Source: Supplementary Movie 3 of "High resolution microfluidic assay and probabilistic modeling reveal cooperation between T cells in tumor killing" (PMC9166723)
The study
The authors form single spheroids of mouse B16 melanoma cells in Matrigel droplets held in a microfluidic chip, add mouse cytotoxic T cells by merging a second, smaller droplet, and follow T cell behaviour and spheroid fate by time-lapse microscopy.

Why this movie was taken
It compares tumour cells with and without the antigen the T cells recognise. Left panel ("B16-Ova"): spheroid of B16 cells expressing ovalbumin. Right panel ("B16-WT"): spheroid of B16 cells without ovalbumin. In both, the T cells are CD8+ OT-1 cells, whose receptor recognises an ovalbumin peptide; they carry GFP (green). Grey is brightfield, showing the spheroid and the droplet in its hexagonal well. Imaging is of a single plane with a ×20 objective, so T cells moving in 3D can leave focus. The printed clock (h:min) runs from 00:00 to 20:12; the paper gives 2 min per image, but many frames in the file are duplicates. Scale bar 100 µm.

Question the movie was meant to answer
Do the T cells' positions and movements relative to the spheroid, and the spheroid's appearance over time, differ between the two tumour cell types?

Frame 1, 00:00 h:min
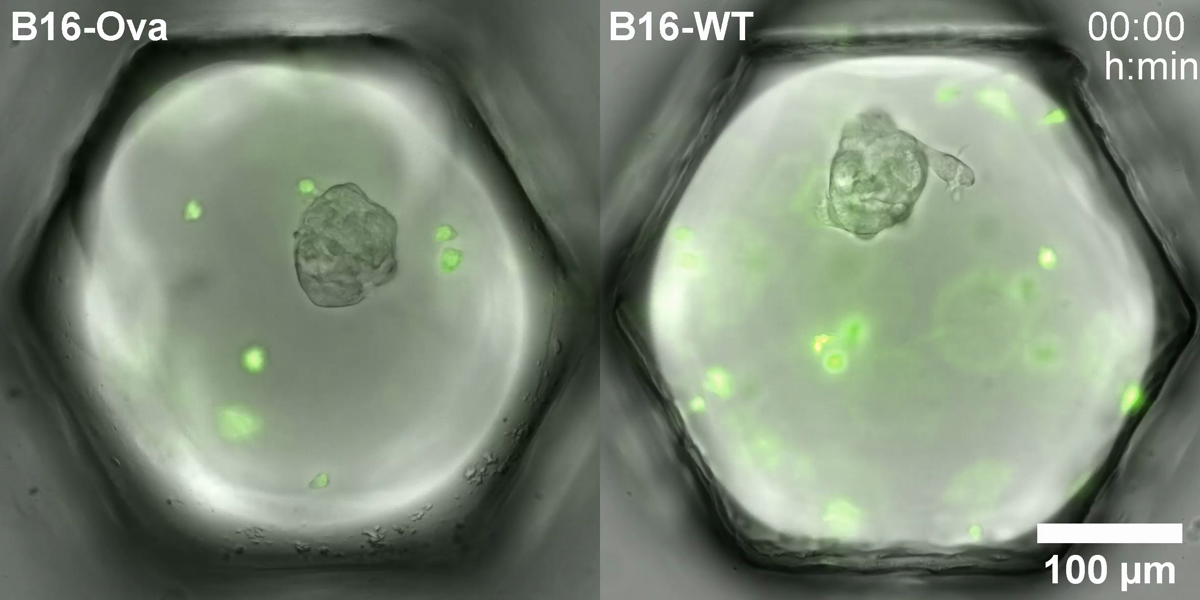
Each droplet stages an encounter between a small melanoma spheroid and CD8+ OT-1 T cells in Matrigel. The T cells must crawl to the tumour and scan it by touch. From other work, the OT-1 receptor binds the ovalbumin peptide SIINFEKL on the MHC class I molecule H-2Kb. Recognition stops the T cell, builds a synapse and releases perforin and granzymes; engaged T cells can also secrete chemokines that recruit others, and IFN-γ, which raises the normally low MHC I of B16 cells. B16-WT cells lack the peptide, so the comparison asks which T cell behaviours depend on antigen.

At the start, both spheroids look intact. The B16-Ova spheroid is compact, about 70 by 85 µm, with a smooth, sharp border that suggests cohesive cells. The B16-WT spheroid is similar in size, but an elongated cell or small group projects from one side, probably migrating into the gel. GFP-positive T cells are mostly dispersed: in the B16-Ova droplet one sits at or beside the spheroid edge, while the B16-WT droplet has more T cells, many near its periphery and none clearly attached. Some are rounded, others angular or tapered, hinting at motility. That unequal starting number matters: later accumulation must be judged against the T cells available in each droplet.

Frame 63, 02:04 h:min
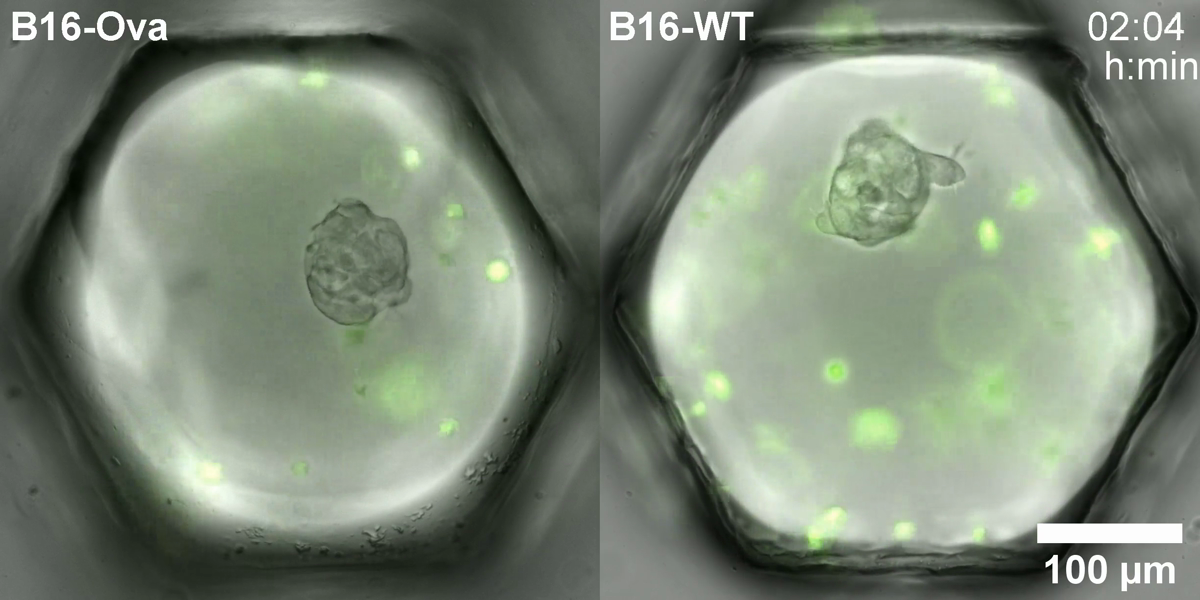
The T cells are in a search phase: in both droplets they crawl through the gel, meet the tumour only briefly and do not yet accumulate. Beside the B16-Ova spheroid, the initial neighbour has gone by 00:20; a T cell then lies close to the opposite flank, one touches the lower flank at 00:40, and by 01:04 T cells are in the gel below. At 02:04 one blurred cell lies just beneath the spheroid, but contact is uncertain in a single plane. Antigen has therefore not produced visible lasting arrest; T cells may need repeated encounters, perhaps because B16 cells initially display little peptide–MHC.

T cells also pass near B16-WT without settling, while one round cell stays almost fixed in mid-droplet, showing that its neighbours' movement is active migration, not gel flow. Both spheroids remain intact. B16-Ova shifts by roughly 15 µm, possibly through gel relaxation; B16-WT's projecting cell becomes smoother, with fine extensions at its tip, and a small bulge grows on the opposite side, suggesting continued protrusive activity.

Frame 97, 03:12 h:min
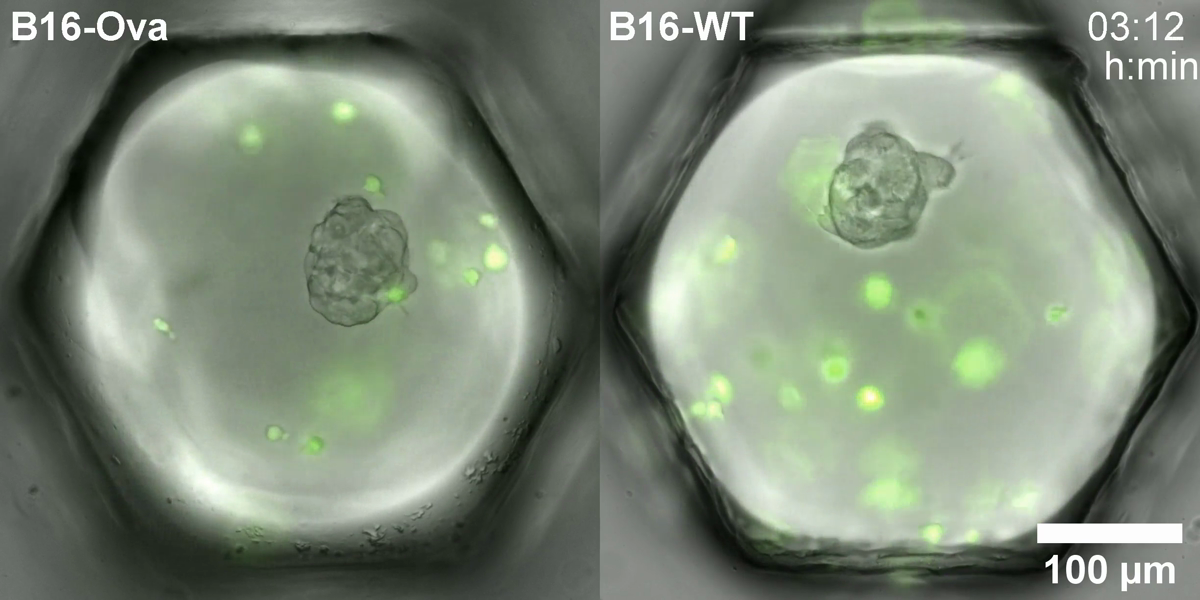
The first longer-lasting contact appears on the antigen-bearing tumour. A T cell beneath the B16-Ova spheroid moves onto its lower edge by about 02:12. A GFP-bright cell, probably the same one, reaches the notch beside a bulging tumour cell by 02:36 and stays there to 03:12. Arrest of this kind fits OT-1 receptors finding peptide–MHC and stabilising a synapse, but the notch could also simply hold the cell. A thin process beside it could belong to either cell. A second T cell lies against the opposite end around 02:48–03:00 but is separated by 03:12, so contact does not always lead to arrest.

On B16-WT, GFP overlies the lower flank from 02:12 to 02:28 and clears by 02:36. It lies within the tumour outline, so in one plane the T cell may have touched the tumour or passed above or below it; either way it did not stop for long. The later blurred GFP beside this spheroid lies out of focus, so contact cannot be judged. Its projecting cell has shortened and rounded. Neither spheroid shows visible damage, and one engaged cell is not yet recruitment.

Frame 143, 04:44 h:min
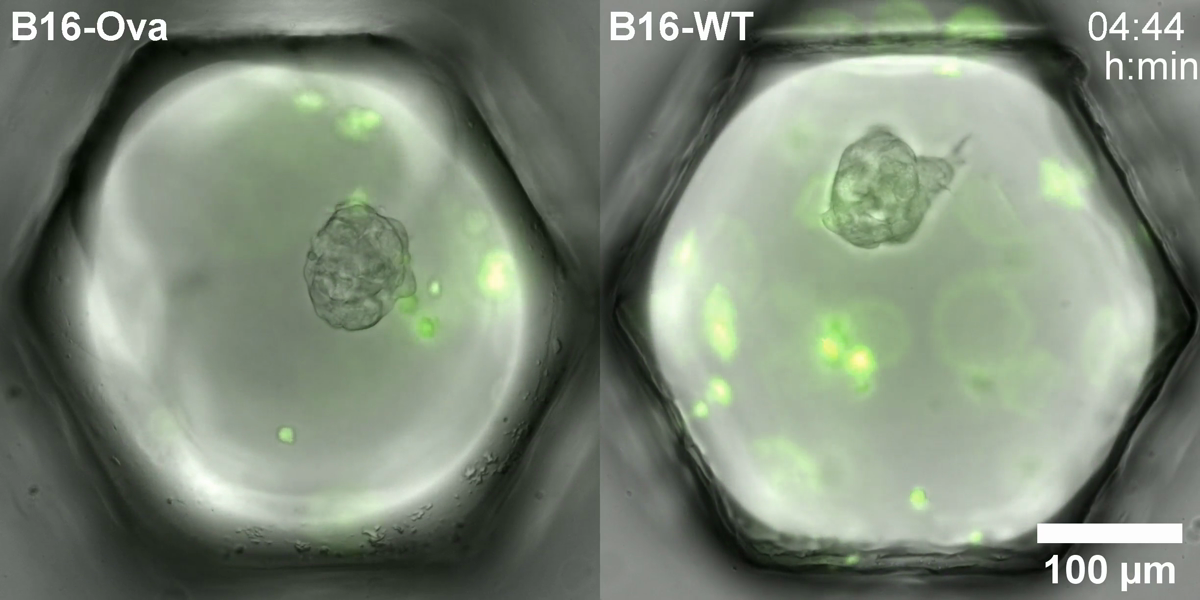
T cell contact with the B16-Ova tumour is mobile and reversible, and one T cell now lets go. The cell from the notch spreads over the bulging tumour cell at 03:24–03:32, crosses the lower spheroid by 03:44, reaches the lower edge at 04:00 and by 04:12 lies 20–25 µm out in the gel. If this is one cell, it had been on the tumour since about 02:12, so nearly two hours of contact ended without visible damage, which weakens the earlier arrest reading. Its hits may have been absent or sublethal: in other 3D cultures, over 90% of single OT-1 contacts leave B16F10-OVA cells alive [PMC8410835]. A second, dimmer T cell sits at the notch from about 03:40 to 04:44, too defocused to judge contact.

Another T cell crosses the gel from about 120 µm away to within roughly 20–25 µm of the notch, averaging near 1 µm/min. Such a sustained approach could reflect chemokine from an engaged T cell, but one track could also be persistent random crawling. GFP also reaches the opposite pole by 04:44.

In the B16-WT droplet, an elongated T cell joins the stationary one and rounds up, and both stay together well away from the tumour. T cells can therefore linger together without tumour antigen, perhaps through adhesion such as LFA-1–ICAM-1. Blurred GFP persists beside B16-WT, but contact remains uncertain. Neither spheroid shows clear damage.

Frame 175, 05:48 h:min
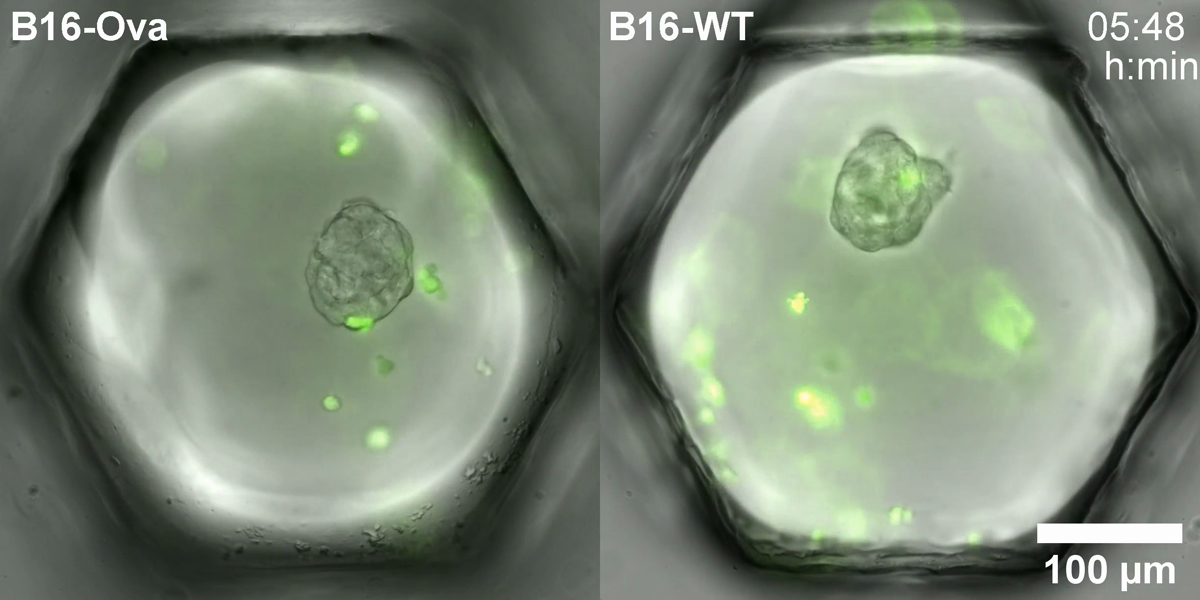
On the B16-Ova tumour, a T cell now commits to a closer contact. It is probably the one that crossed the gel earlier: it passes below the notch, reaches the lower edge by 05:24–05:28 and stays there to 05:48, flattened against the tumour. About 20 minutes of flattened contact suits synapse formation, though a T cell crawling along the surface could look similar. The dimmer T cell from the notch does the opposite and moves off into the gel from about 05:20. Another approaches the flank at just under 1 µm/min and stops short of visible contact, while others remain in the gel below, so recruitment is still unproven. The tumour's bulge has smoothed away by 05:48, probably through cell rearrangement, with no visible breakdown.

Near B16-WT, the lingering T cell pair separates: one comes within about 30 µm of the tumour, then veers away, showing that their association was transient and an approach need not end in contact. Yet GFP appears over this spheroid, sharp on the projecting cell at 05:40 and over the neighbouring tumour body by 05:48. That T cell may lie above, below or inside, so overlap with the tumour does not by itself indicate antigen recognition. The projecting cell has retracted most of its thin process.

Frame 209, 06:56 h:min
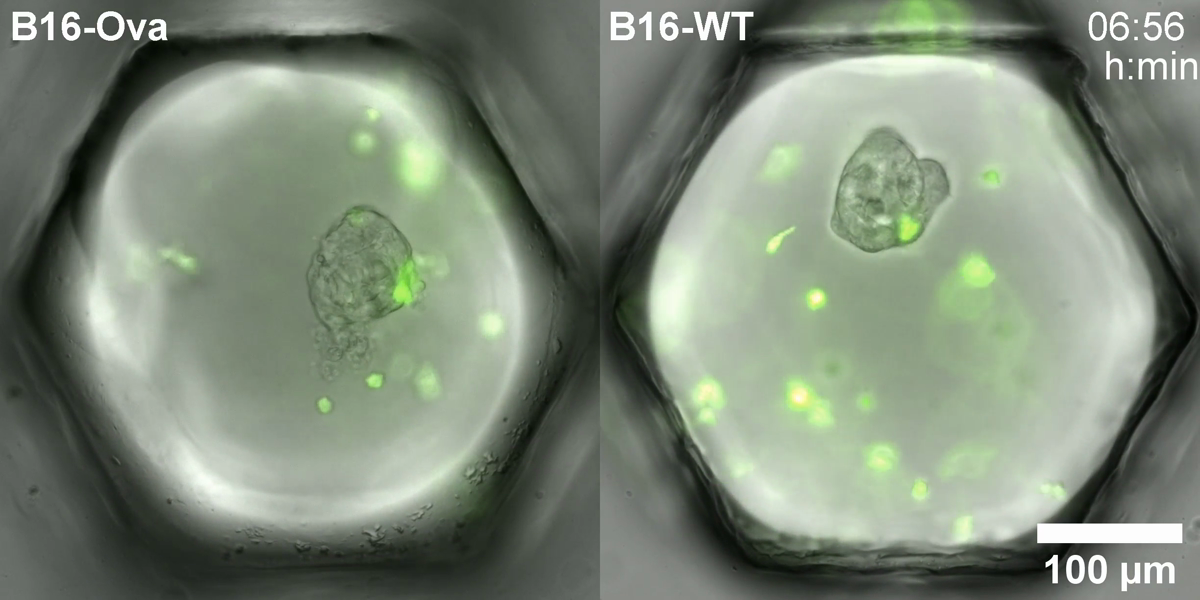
The OT-1 T cells now appear to be killing B16-Ova cells: the first visible damage starts where a T cell had lain flattened. By 06:00 granular material appears just outside that lower edge, as GFP shifts over the adjacent tumour. By 06:56 it is a loose cluster of vesicles about 35–40 µm across. This looks like apoptotic fragmentation of one or a few tumour cells, probably through perforin-delivered granzymes activating caspases. The timing and location strengthen the synapse reading, although spontaneous death remains possible without a death reporter. The bulging tumour cell at the flank also swells out again and pinches into small blebs at 06:08–06:36, with a round T cell close by but not visibly touching, so not every sign of damage follows an obvious contact.

The GFP-bright cell then slides along the lower flank and by 06:48 meets the T cells gathered there, ending as a bright wedge beside a small bleb. This is local accumulation, perhaps aided by chemokine or stronger adhesion. Most of the spheroid remains intact.

Over B16-WT, one GFP signal, probably a single T cell, stays within the tumour outline: it moves from the upper body to the projecting cell by 06:12, across the centre and, after fading out of focus, to the lower flank by 06:52. It has caused no visible fragmentation, so continued overlap is not enough for damage. The projecting cell has become smoothly rounded.

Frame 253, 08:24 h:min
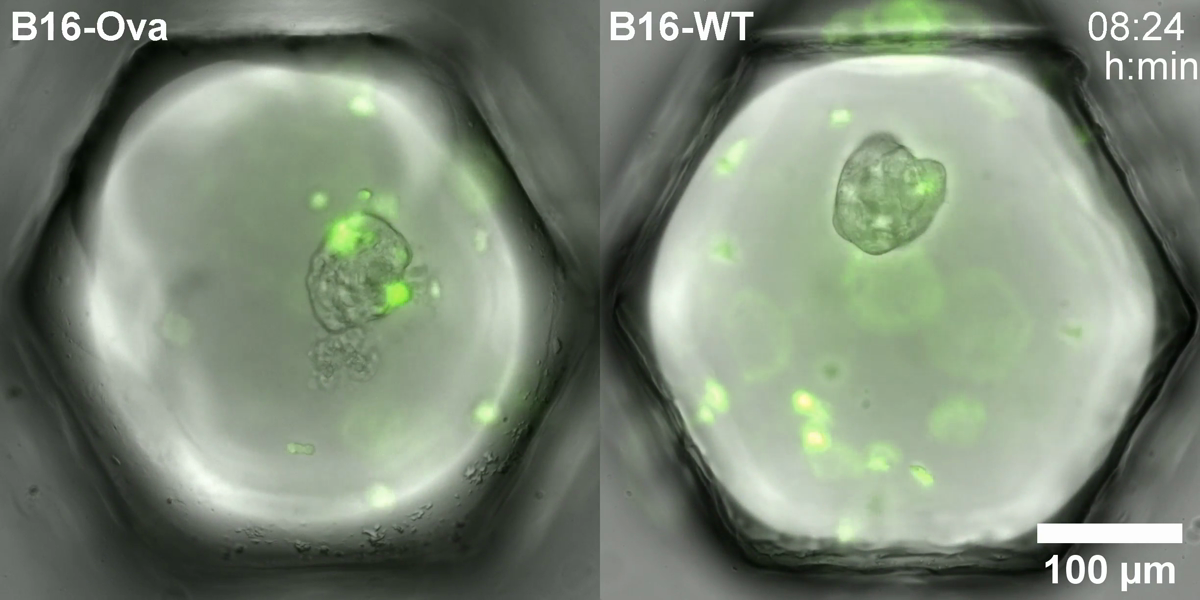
The OT-1 T cells now occupy the B16-Ova tumour in two ways: some hold one site while others patrol the surface. GFP persists at the damaged flank in every view from 06:56 to 08:24, ending as a compact bright spot. Dwell this long fits antigen-driven arrest, though cells may be replacing one another. A second, blurred group comes in from the gel at about 1.3 µm/min, reaches the upper shoulder by 07:28 and moves to the far side of the upper pole by 08:24, at about 1 µm/min. Other T cells gather above that pole, strengthening the case for local recruitment or retention.

Beside the held site, a dark, rounded body about 15 µm across stands out in the tumour at 07:44–08:08. It may be a tumour cell rounding up to die, although mitosis would look similar. By 08:24 the border dents inward there and small debris lies outside. The earlier fragment cluster has not obviously grown, so killing looks piecemeal.

On B16-WT, the same GFP signal keeps travelling within the outline at roughly 3–4 µm/min, through the centre, the projecting cell, the lower border and the projecting cell again. One T cell is probably circling this tumour without halting, held perhaps by integrin adhesion or by the tumour–gel boundary. The projecting cell merges into a smoother outline. The bright T cell pair in the gel barely moves, so stationarity alone does not prove recognition.

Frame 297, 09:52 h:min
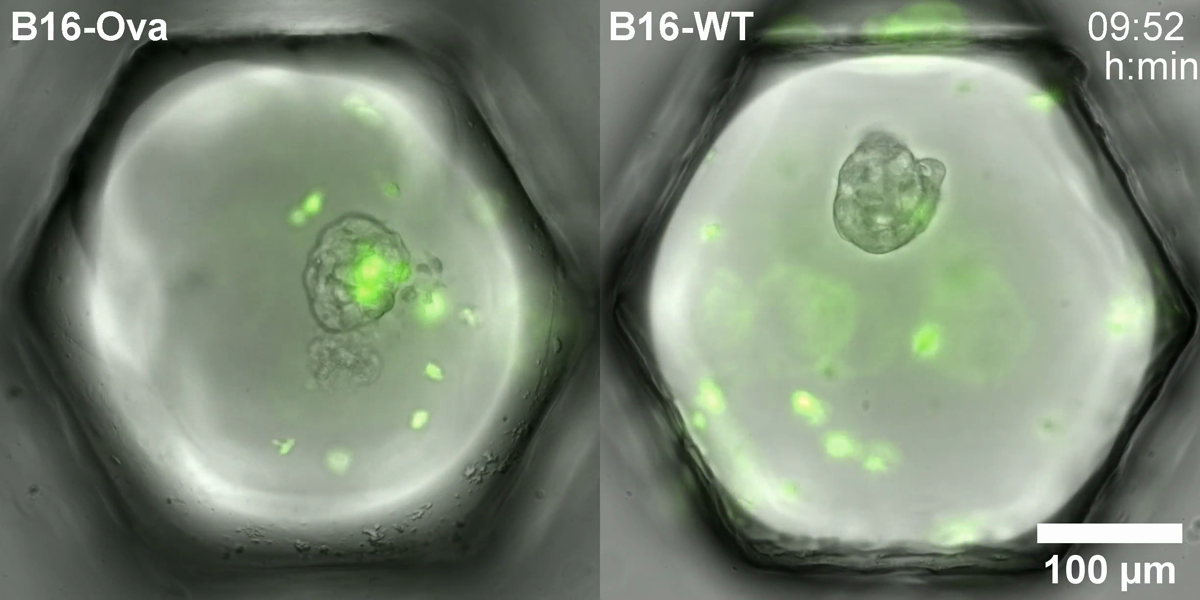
The OT-1 T cells on the B16-Ova tumour now converge instead of holding separate sites. The upper GFP patch travels roughly 30 µm across the spheroid and, by 09:20, joins the group near the damaged flank, where a bright cluster persists to 09:52. The formerly compact flank cell or cells shift inward too, so that arrest was temporary. Such clustering suits antigen-driven retention at a shared target, probably aided by local chemokine, although one plane cannot distinguish infiltration from cells lying above or below.

Beside this cluster, rounded bodies accumulate outside the flank, and another T cell lies among them from 09:20. This probably marks a second site of tumour cell death, although the main spheroid has not visibly shrunk.

On B16-WT, GFP continues its circuit: one flank at 08:40, the lower border, the centre, the upper pole at 09:12–09:20, back down the first flank by 09:28 and to the opposite flank by 09:52. It is probably the same T cell, fading as it passes out of focus, so a T cell can stay on an antigen-free tumour for hours without stopping or being joined by a visible cluster. The projecting cell becomes smaller and more sharply rounded, perhaps through contraction or blebbing, but no fragments appear. The stationary T cell pair in the gel stays where it was.

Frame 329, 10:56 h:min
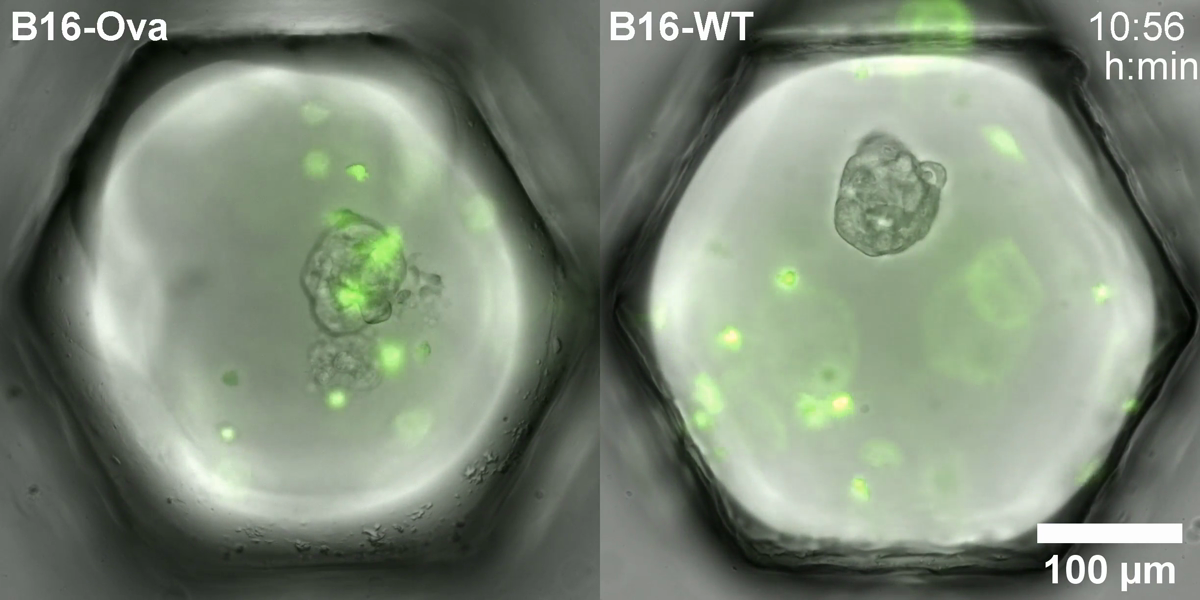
The OT-1 T cells now redistribute over the B16-Ova tumour after a long shared engagement. The cluster near the damaged flank persists to 10:32, then splits into an elongated band at the upper flank and a patch nearer the lower edge. One T cell leaves its outer side at about 10:16, slides over the shoulder at roughly 1.5 µm/min and lies flattened on the upper pole by 10:56. The T cell among the debris goes the other way: it reaches the flank at 10:20–10:32, slips along the edge and is out in the gel by 10:52. Antigen therefore keeps most cells on the tumour while they change targets, but does not bind every cell there. A rounded body bulges beside the lower patch; it may be a tumour cell being extruded or dying, but its membrane looks intact. Debris persists outside the flank.

On B16-WT, GFP marks the projecting cell at 10:00, crosses the body and is last sharp on the opposite shoulder at 10:16; only a diffuse haze remains, gone by 10:52. If this was one T cell throughout, it patrolled the tumour for about four and a half hours without arrest, and no fragments appear. Prolonged residence by a single T cell therefore does not require ovalbumin. The long-stationary pair in the gel breaks up by 10:44, so its arrest was reversible.

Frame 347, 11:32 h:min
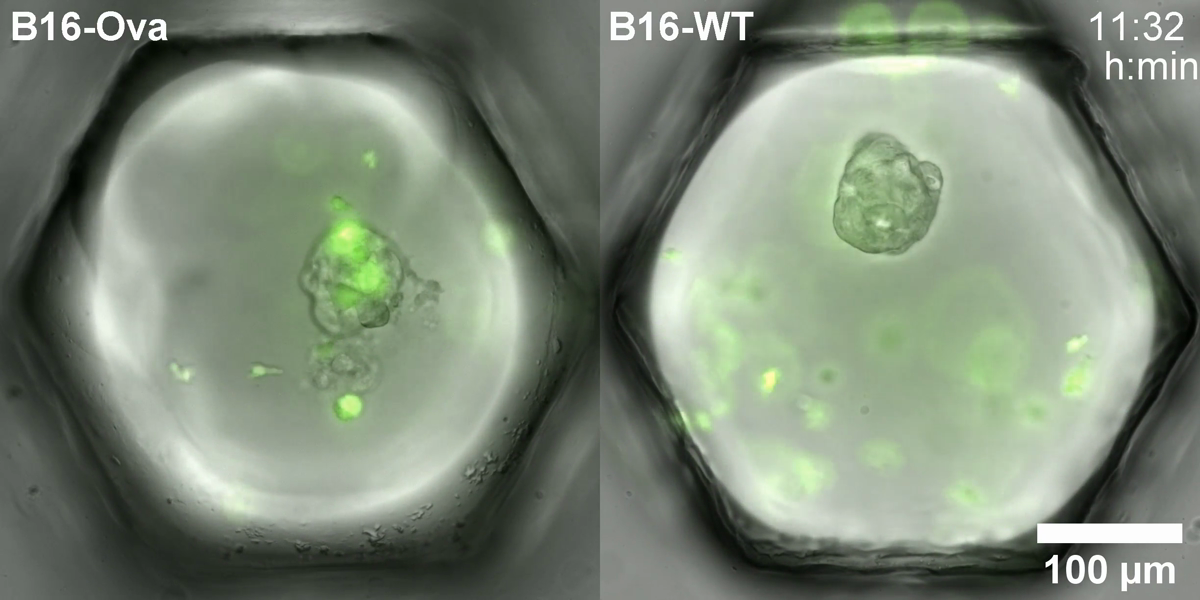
The OT-1 T cells remain engaged on the B16-Ova tumour but shift their occupation toward its upper pole. GFP spans the upper flank and lower body until about 11:20, then becomes two bright groups, at the upper pole and centre, by 11:32; another small T cell lies just outside the pole. Continued antigen contact probably retains these cells while letting them change targets, though depth shifts contribute. The rounded body at the lower flank persists, and the opposite border looks more lobed, suggesting that tumour cell cohesion may be loosening. The T cell that slipped off the damaged flank travels on at about 2 µm/min, rounds the older fragment cluster and stays at its lower edge from 11:20, perhaps held by residual antigen or adhesion.

Near B16-WT, a bright T cell, probably one cell throughout, travels about 70 µm between 11:04 and 11:20, roughly 4 µm/min. It passes within about 10–15 µm of the tumour, then moves away and loses focus. Unlike the earlier patrolling cell, it never visibly attaches, so coming close does not ensure capture. The projecting cell tucks closer to the spheroid, which shows no fragmentation.

